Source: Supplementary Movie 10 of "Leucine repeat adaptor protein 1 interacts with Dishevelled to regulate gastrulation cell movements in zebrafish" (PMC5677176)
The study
The authors use zebrafish embryos to test what the adaptor protein Lurap1, the Wnt/PCP scaffold protein Dishevelled and the kinase JNK do in cell polarity and movement during gastrulation. They combine mutants, mRNA injection and morpholino knockdown with live imaging.

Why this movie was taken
It is one of a series comparing single notochord cells under different conditions. Here the cell overexpresses Xdsh (Xenopus Dishevelled 2), from 80 pg of mRNA injected into wild-type embryos. Labelled donor cells were transplanted at sphere stage into an unlabelled recipient injected with the same mRNA, so that one cell's outline stands out on a dark background; filming was at about 90% epiboly. Green is membrane GFP (cell membrane); red/orange is Histone2B-RFP (nucleus). Single panel, anterior at the top, so left-right is the mediolateral axis. The methods give one image every 15 or 30 s for 15 or 30 min; which applies here is not stated. No clock or scale bar is visible in the frames supplied.

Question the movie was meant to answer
With extra Dishevelled, what shape does a notochord cell take, and what protrusions, if any, does it make, where and for how long?

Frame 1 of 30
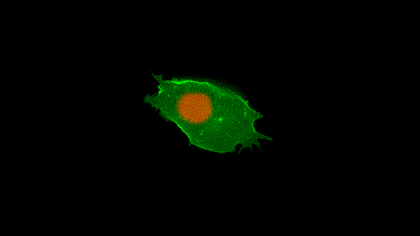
This is a single notochord precursor in the dorsal midline of a late gastrula, packed among unlabelled neighbours that surround it in the dark field. In normal zebrafish gastrulae, Wnt/PCP signalling, acting through Dishevelled and downstream regulators of actin and myosin, helps such cells elongate and align mediolaterally. They then wedge between one another, narrowing the notochord and lengthening it along the anterior-posterior axis. Dishevelled has to be active at the right level and place, since in other work both loss and excess disturb this polarity [PMC7554312]. Here Xdsh is raised in donor and host alike, so the cell's behaviour reflects an altered tissue as well as its own excess.

At the start the cell still has a long axis, with a body about 1.7 times longer than wide, but tilted some 25° from mediolateral. The wild-type notochord cell filmed in the same series is about 2.5 times longer than wide and lies almost exactly mediolaterally. Membrane GFP shows thin, filopodium-like spikes and small, broader extensions concentrated at both ends, with a posterior-pointing fan at one end and an anterolateral spike on the anterior shoulder of the other, while the long anterior and posterior faces are mostly smooth. Bipolarity is therefore weak but not abolished. Histone2B-RFP marks one round, intact interphase nucleus, so the shape is not due to mitotic rounding. The few internal GFP spots are probably endocytic or secretory vesicles. Protrusion lifetimes, and whether the tilt persists, need later frames.

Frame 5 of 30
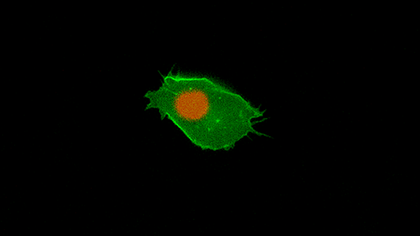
The cell is rebuilding its protrusions faster than it changes shape, so the protrusions come and go from ends that persist. At the end farther from the nucleus, the posterior-pointing spikes shrink to stubs over three to four frames, while new filopodium-like spikes extend more laterally beside one long spike that lasts throughout. This is probably local actin assembly and disassembly, although spikes leaving the focal plane could also seem to vanish. At the nuclear end, the broad extension spreads into a forked tip. On that end's anterior shoulder, the spike present at the start lengthens within one frame to about two-thirds of a nuclear diameter, then shortens as several finer, anterior-pointing spikes take its place.

A thin membrane GFP line now runs from that shoulder toward the nucleus, probably a fold or the edge of an overlapping lamella. The long faces stay mostly smooth, and the tips, elongation and tilt barely change. Excess Xdsh has therefore not stopped protrusion or spread it all round the cell, but the anterior-pointing spikes show that protrusions are not strictly mediolateral here. The wild-type cell in the same series shows no such spikes on its anterior or posterior face, although one cell of each kind cannot prove that Xdsh is the cause.

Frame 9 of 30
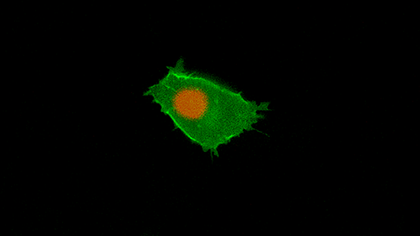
The cell is now protruding along the anterior-posterior axis as well as from its two ends, so its protrusive polarity is looser than it first appeared. At the anterior shoulder, the fine spikes give way to a broader, sheet-like extension that grows anteriorly over the last two frames. At the posterior corner, which was nearly smooth, small buds appear and lengthen into posterior-pointing spikes that change form but keep the same site. This weakens my earlier view that protrusion stays at the two ends, although most of both long faces remains smooth.

The far end fills the notch between its spikes with a broad lateral lobe, then breaks into blunt projections, while the long spike persists but looks fainter. The forked nuclear-end tip narrows to a point. Branched actin assembly probably drives the broader extensions. The cell body becomes more angular, but its elongation and tilt change little, so these protrusions have not yet reoriented it.

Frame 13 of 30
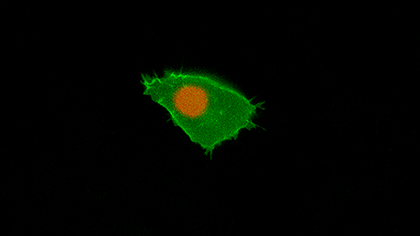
The cell withdraws the anterior sheet it had just built and shifts protrusive activity back to its nuclear end. Over about two frames the sheet collapses to a narrow spike, which then thins almost to nothing, so it was a brief probe rather than a lasting new front. At its base, membrane GFP stays bright and kinked, probably where retracting membrane folds. As the shoulder flattens, the nuclear end tapers and its tip becomes ruffled, then bears a fan of fine spikes by the current frame. Most point anteriorly, so activity has returned to an end without becoming strictly mediolateral.

The posterior corner keeps its site, merging its buds into a forked stalk that thins to spikes. The far end trades its broad lobe for a thin forked projection, while the long spike persists. Site stability alongside rapid remodelling suggests local polarity cues or adhesions outlast individual actin structures. The body becomes more wedge-shaped, but the nucleus hardly moves and the cell makes no clear mediolateral advance.

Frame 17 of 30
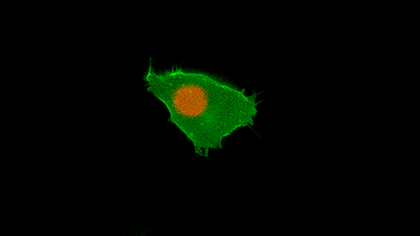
The cell now turns its posterior corner from a site of thin probes into a small posterior advance. The spikes there thicken, a web-like sheet spreads beside them, and by the current frame the bright membrane line across their base has gone and the body continues into a blunt, notched lobe. Actin-driven sheet growth between filopodia is the likely cause, though a shift in focal plane could contribute. This strengthens the view that protrusion is not confined to the mediolateral ends, as do three fine spikes that now stand on the anterior shoulder. On the nuclear-side posterior flank, a single short spike lengthens briefly and shrinks to a nub without leaving its site.

At the nuclear end, one spike from the fan lengthens quickly anterolaterally, then swings to point straight anteriorly and shortens as its neighbours withdraw; pivoting at the base or movement of contacting neighbours could turn it. With that swing, the cell's mediolateral reach, protrusions included, drops by about a tenth. The far end replaces its fork with a broader, spiky edge, and the long spike persists. The body grows more triangular and slightly less elongated while the nucleus stays put, so these protrusions produce no net mediolateral elongation.

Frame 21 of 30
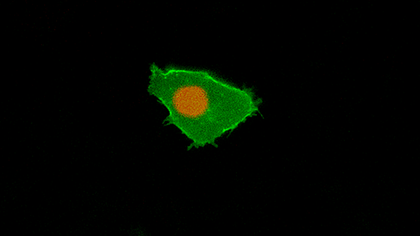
The cell partly pulls back its posterior advance and spreads protrusive activity along its posterior side. The blunt lobe shortens over about two frames, its flank straightens, and bright membrane GFP again runs along the corner, leaving two stubby, splayed spikes. The advance was therefore largely temporary, perhaps because its adhesions failed to hold against cortical tension.

Meanwhile a new fine spike appears on the far flank of that corner. On the nuclear-side flank, the nub left by the earlier spike broadens, then sprouts a branched tuft from the same place relative to the nucleus, so this site has outlasted its first protrusion. My description of mostly smooth long faces now fits only the anterior one, which loses its shoulder spikes, though haze there could hide protrusions outside the focal plane.

The nuclear end converts its anterior spike into a two-pronged sheet, then fills the gap to form a broad, blunt end, without advancing laterally. At the far end the long spike shortens and can no longer be followed with confidence. The cell remains roughly triangular with its nucleus in place, so this wider protrusive activity still yields no mediolateral elongation.

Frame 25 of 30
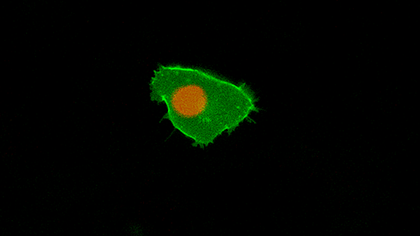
The cell pulls in its longest anterior and posterior outgrowths, replacing them with shorter, scattered ones, so its outline becomes smoother without becoming more elongated. At the nuclear end, the anterior prong folds, sinks level with the anterior face within about three frames and is gone, leaving a straight, GFP-bright edge. Meanwhile a broad, finely serrated lobe bulges from that end's posterior side, deepening the concavity behind it. This probably combines local actin-driven spreading with tension along the concave edge.

The posterior corner's splayed spikes shrink to short buds. On the nuclear-side flank, the tuft thins and a long, filopodium-like spike points posterolaterally from beside it. That spike nearly vanishes, then is visible again at the same site, so it may have left focus rather than retracted. Small spikes keep changing along the opposite flank and far end.

Membrane GFP spots become clearer posterior to the nucleus, perhaps endosomes recycling retrieved membrane, though a focal shift is possible. The nucleus stays near the same end.

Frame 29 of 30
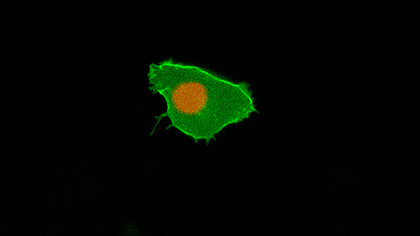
The cell trades one posterior-side probe for another and tidies its far posterior flank, again without lengthening mediolaterally. On the nuclear-side flank, the remnant of the tuft extends over three frames into a long, filopodium-like spike pointing posterolaterally. It then bends at an elbow, perhaps pushed by a neighbour or buckling under tension, while the long spike beside it shrinks to a stub. On the opposite flank, spikes and a small bud are absorbed and membrane GFP becomes a smooth, slightly concave line, probably cortical contraction. The far end sharpens to a point, and the posterior corner flattens, keeping only short spikes.

The nuclear-end lobe briefly sends out a lateral finger, withdraws it and ruffles, while small spikes return to the adjoining anterior edge. The internal GFP spots stay clear until the last frame of this interval, when fewer are in view; they may have left focus. Cell and nucleus together shift anteriorly by about a tenth of a nuclear diameter. Near the movie's end, the cell is stubbier than at the start, with short-lived protrusions in several directions. The wild-type cell of the same series, by contrast, stays narrow and aligned, but one cell of each kind cannot isolate Xdsh's contribution.

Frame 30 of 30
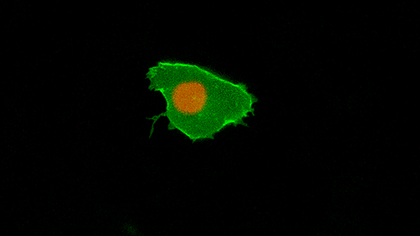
The cell keeps remodelling its fine protrusions in this last single-frame step, while its body and nucleus stay put. On the nuclear-side flank, the bent spike grows a second, lateral arm from its elbow, forming a clear fork. I suggested pushing or buckling there, but the elbow now looks more like an early branch point, probably where new actin bundles extended the membrane. This fork stands where a short spike and then a tuft stood earlier, so the cell has reused one flank site for more than half the movie. The neighbouring stub broadens into a small web, and the posterior corner loses most of its spikes.

The far end swaps its point for a blunt, spiky edge. On its posterior side, new spikes project beyond a bright membrane GFP patch, probably folded or overlapping membrane. The nuclear-end lobe stays ruffled, while the adjoining anterior edge smooths again.

Over the movie, this Xdsh-expressing cell made mostly short-lived protrusions at its ends, anterior shoulder and posterior side, and finished only about one and a half times longer than wide. That fits weakened mediolateral polarity, but one cell cannot show that Xdsh caused it.

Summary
In normal gastrulae, Wnt/PCP signalling through Dishevelled biases notochord cells to elongate and intercalate mediolaterally. Thirty frames fit the 30 s, 15 min option, so one frame is probably 30 s, although another movie of the series has only 24 frames, so clips may be trimmed. This Xdsh-expressing cell began with a body about 1.7 times as long as wide, tilted about 25°, with protrusions concentrated at both ends (frame 1). It then rebuilt its filopodium-like spikes and small sheets every few frames, probably by local actin turnover. An anterior sheet grew by frame 9 and was gone by frame 13. The posterior corner spread into a lobe by frame 17 (about 8 min) and had partly withdrawn by frame 21. Spikes then spread along the posterior side, ending with a forked one (frame 30, about 14.5 min). The body became wedge-shaped and finished about 1.5 times longer than wide: its mediolateral span did not change, it widened slightly, and its protrusions reached about a tenth less far. I called the nucleus stationary, but over the whole movie it moved anteriorly by about a third of its diameter, and the cell body by about half. A faint, out-of-focus patch of membrane GFP posterior to the cell moves mainly sideways late in the movie, so uniform stage drift alone probably does not explain this, but tissue flow and active migration cannot be separated.

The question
This movie answers the question partly. For this cell, the shape is clear: a tilted oval (frame 1) becomes a stubbier wedge (frames 17-30) that never elongates mediolaterally. It makes many filopodium-like spikes and small, broader extensions. Both ends remain active, but protrusions also form at the anterior shoulder (frames 1-18), the posterior corner (from frame 6) and the posterior flanks (most from frame 13 on). The middle of the anterior face makes almost none, so protrusion is multidirectional without being uniform. Most individual forms last only a few frames, roughly one to two minutes at 30 s, although some sites and one spike last longer. The wild-type cell of the same series (Supplementary Movie 7) stays 2.5 to 3 times longer than wide, aligned within a degree or so of mediolateral, with smooth long faces and protrusions only at its tips. The cell expressing the mutant Dishevelled Xdd1 (Supplementary Movie 11) is nearly equilateral, at 1.1 to 1.2. The Xdsh cell lies between them, so weakened mediolateral polarity fits, but complete loss does not. Earlier work also links raised Dishevelled to randomised protrusions, though the review cited draws partly on this same study [PMC7554312]. One optical view of one cell per condition cannot establish Xdsh as the cause.

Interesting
First, the anterior face is mostly smooth while the posterior side protrudes (frames 17-30), whereas the wild-type cell keeps both faces smooth. Since Prickle normally gathers at the anterior membrane of such cells [PMC5882663], some anterior-posterior cortical polarity may survive excess Xdsh. Confidence is low to moderate, because the anterior haze may hide protrusions. Z-stacks with myosin and Prickle reporters, in control and Xdsh cells, would test it.

Second, some sites outlast their neighbours. One far-end spike can be followed in every frame to about frame 18 (8 to 9 min). A spot on the nuclear-side posterior flank, fixed relative to the nucleus, carries in turn a short spike, a nub, a tuft and a forked spike (frames 13-30). They may be adhesion-anchored. Confidence is moderate to high for the persistence, low for the cause. Faster imaging with actin and cadherin reporters, then laser cutting to look for recoil, would test this.

Third, the spike at that flank site bends and then forks (frames 29-30). It could be a branching filopodium probing neighbours, or a retraction fibre. The fork is clear, but its mechanism is not. Actin and fascin reporters, with labelled neighbours, would show whether tips grow or remain attached during retraction.

